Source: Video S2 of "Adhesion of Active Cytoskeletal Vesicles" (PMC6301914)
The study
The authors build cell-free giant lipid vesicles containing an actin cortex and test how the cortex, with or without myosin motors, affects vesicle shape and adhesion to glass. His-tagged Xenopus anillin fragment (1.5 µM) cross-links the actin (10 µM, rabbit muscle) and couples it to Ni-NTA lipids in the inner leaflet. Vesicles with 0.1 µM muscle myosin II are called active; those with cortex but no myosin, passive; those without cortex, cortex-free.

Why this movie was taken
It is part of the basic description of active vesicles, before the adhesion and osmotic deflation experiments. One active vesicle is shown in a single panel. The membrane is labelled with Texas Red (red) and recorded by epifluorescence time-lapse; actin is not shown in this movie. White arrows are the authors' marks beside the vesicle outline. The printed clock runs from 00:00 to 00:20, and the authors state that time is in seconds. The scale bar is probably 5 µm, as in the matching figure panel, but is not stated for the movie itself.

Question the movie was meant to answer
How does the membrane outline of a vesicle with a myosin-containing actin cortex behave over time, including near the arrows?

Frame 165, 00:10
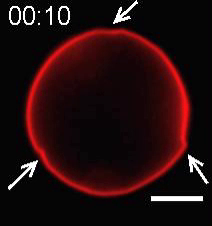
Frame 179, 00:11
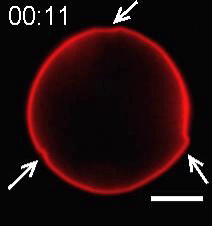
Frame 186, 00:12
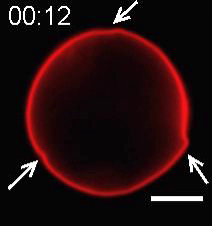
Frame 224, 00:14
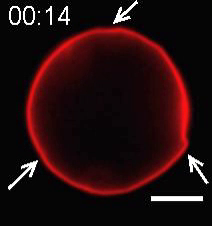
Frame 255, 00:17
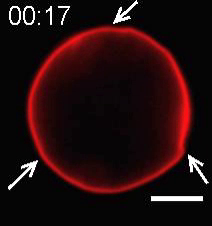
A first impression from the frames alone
Near-simultaneous change at three distant sites around 00:13-00:14. Seen: within about a second the lower left notch vanishes, the top dent becomes shallower with more haze beneath it (frames 206 to 214), and the gentle upper right bend sharpens into a corner. These sites lie far apart on the vesicle. Inference 1: a connected shell redistributes tension, so failure at one anchor loads others, as in an avalanche. Inference 2: one out-of-plane tilt brings a different section of a static shell into focus. The new haze under the top dent makes tilt a serious rival. Either reading would treat these as one global event rather than three local ones.

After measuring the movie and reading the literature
Vesicle's spots change nearly together, probably by chance
In one motor-driven artificial cell (one vesicle, one event), a notch began to vanish and a blurred membrane patch appeared far away within about half a second while a corner elsewhere grew slowly, but the outline as a whole was no busier than usual, so a single event linking the sites is neither shown nor excluded.

What cannot be tested here comes first: there is one vesicle, one plane, no actin signal and no matching passive movie, so neither cause nor coupling can be established. None of the four other movies opened can repeat the observation.

The reader proposed that three distant sites changed together around 00:13-00:14 as one global event. I traced the outline and the haze inside it over all 300 frames, about 15 per second.

Two of the three sites show a clear, nearly simultaneous change. The lower-left notch begins to go at frames 204-208, loses its sharp concavity at 209 and is gone by about 233. Membrane haze under the top edge begins at 203-206 and is complete by 212-214; it is the strongest haze step in the movie. The third is misdescribed: the upper-right corner starts at 197-206 but takes about 4.5 s. Shallowing of the top dent is too small to time.

Is this one event? The outline at 205-215 is not unusually busy: its change ranks at 0.83 of all windows, and shifting sectors randomly in time gives as many co-active sectors somewhere in 87-100% of trials. A larger multi-site change falls at 247-259, of modest significance after better registration (p 0.049). Against my reading, haze-step rms is highest at 207-208 and ranks 0.99, mostly from the top patch; and the test is weak for three sites. The sites were also picked after viewing. A link is neither shown nor excluded.

Tilt remains a rival. A movie-wide dimming of 5-8% surrounds the event and shares its sign in 13 to 14 of 15 sectors. But comparing before with after, haze rises only at 70-100 degrees, there is no in-plane rotation, and the patch slides about 12 degrees along the rim in half a second, as a local fold would.

The favoured account, at about 65%, is overlapping local remodelling. The authors already describe vertices appearing and disappearing and attribute them to local filament sliding; Fig. 1c shows the states at 10 and 20 s. They do not report timing between sites. The nearest other papers opened concern travelling deformations in microtubule vesicles and blebbing liposomes; neither tests this event.

The follow-up is two-plane imaging with labelled actin in many active and passive vesicles, with sites chosen before timing.

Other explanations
1. Out-of-plane tilt or focus shift, about 20%. For: new haze implies inclined membrane near the section; a movie-wide haze dimming of 5-8% surrounds the event and has the same sign in 13-14 of 15 sectors; by my estimate from standard theory, rotational diffusion of a 7.7 um sphere (if the bar is 5 um) moves the rim 0.1-0.2 um in 0.5 s. Against: comparing before (195-205) with after (212-222), raw haze rises by 0.26-0.49 log units only at 70-100 deg and stays between -0.13 and +0.02 elsewhere; mean edge width shows no lasting step; no in-plane rotation across the event (0 deg, r 0.89 edge, 0.80 intensity). Edge-pattern registration at other epochs gave 5.5 to 7 deg shifts while intensity gave 0, which I read as feature migration. One plane cannot exclude a small tilt.
2. Tension redistribution through a connected shell (avalanche), about 10%. For: close onsets. Against: no outline-wide edge clustering then, unlike durations. A lag-with-distance test was not run, and three sites of unlike duration could not carry it.
3. Compression, illumination or registration artefact alone, about 5%. For: the movie-wide dimming may be of this kind. Against: notch loss and top patch are plain in raw crops; no splice.

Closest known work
PMC6301914 (source, opened) is nearest: same vesicle, same notch loss and corner in Fig. 1c; it does not compare timing between sites. PMC12084157 (opened in passages): active microtubule vesicles with travelling membrane deformations and contour-mode time correlations; same kind of analysis, different cytoskeleton and larger deformations. PMC12139798 (opened in passages): actomyosin liposomes bleb by cortex rupture or detachment, with the suggestion that pressure release spreads rapidly through the liposome; closest to the coupling idea, but about blebs. PMC11236970 (opened in passages): myosin-induced liposome shape change at 6 s intervals. PMC10043271 (abstract only): stress transmission in a biomimetic cortex. Searches for avalanches or cytoquakes returned no matching vesicle result. Left as new: only the sub-second timing of two sites in one vesicle, which is not shown to be a linked event.

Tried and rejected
Per-frame curvature of the top dent was too noisy to time. The first synchrony test is open to registration leakage when the lower-right dent jumps, so it was repeated with robust registration, which weakened the late burst (p 0.0035 to 0.049). The edge test detects that late burst, so it is not blind, but it has low power for an event of only three sectors. Fits of the lower-right dent and wide-window top haze depended on window and were not used for timing. A bright particle passes the lower-left arrow at about frames 74-97 and contaminates notch traces there, not at 205. Lag against distance was not run. No duplicate frames were found.

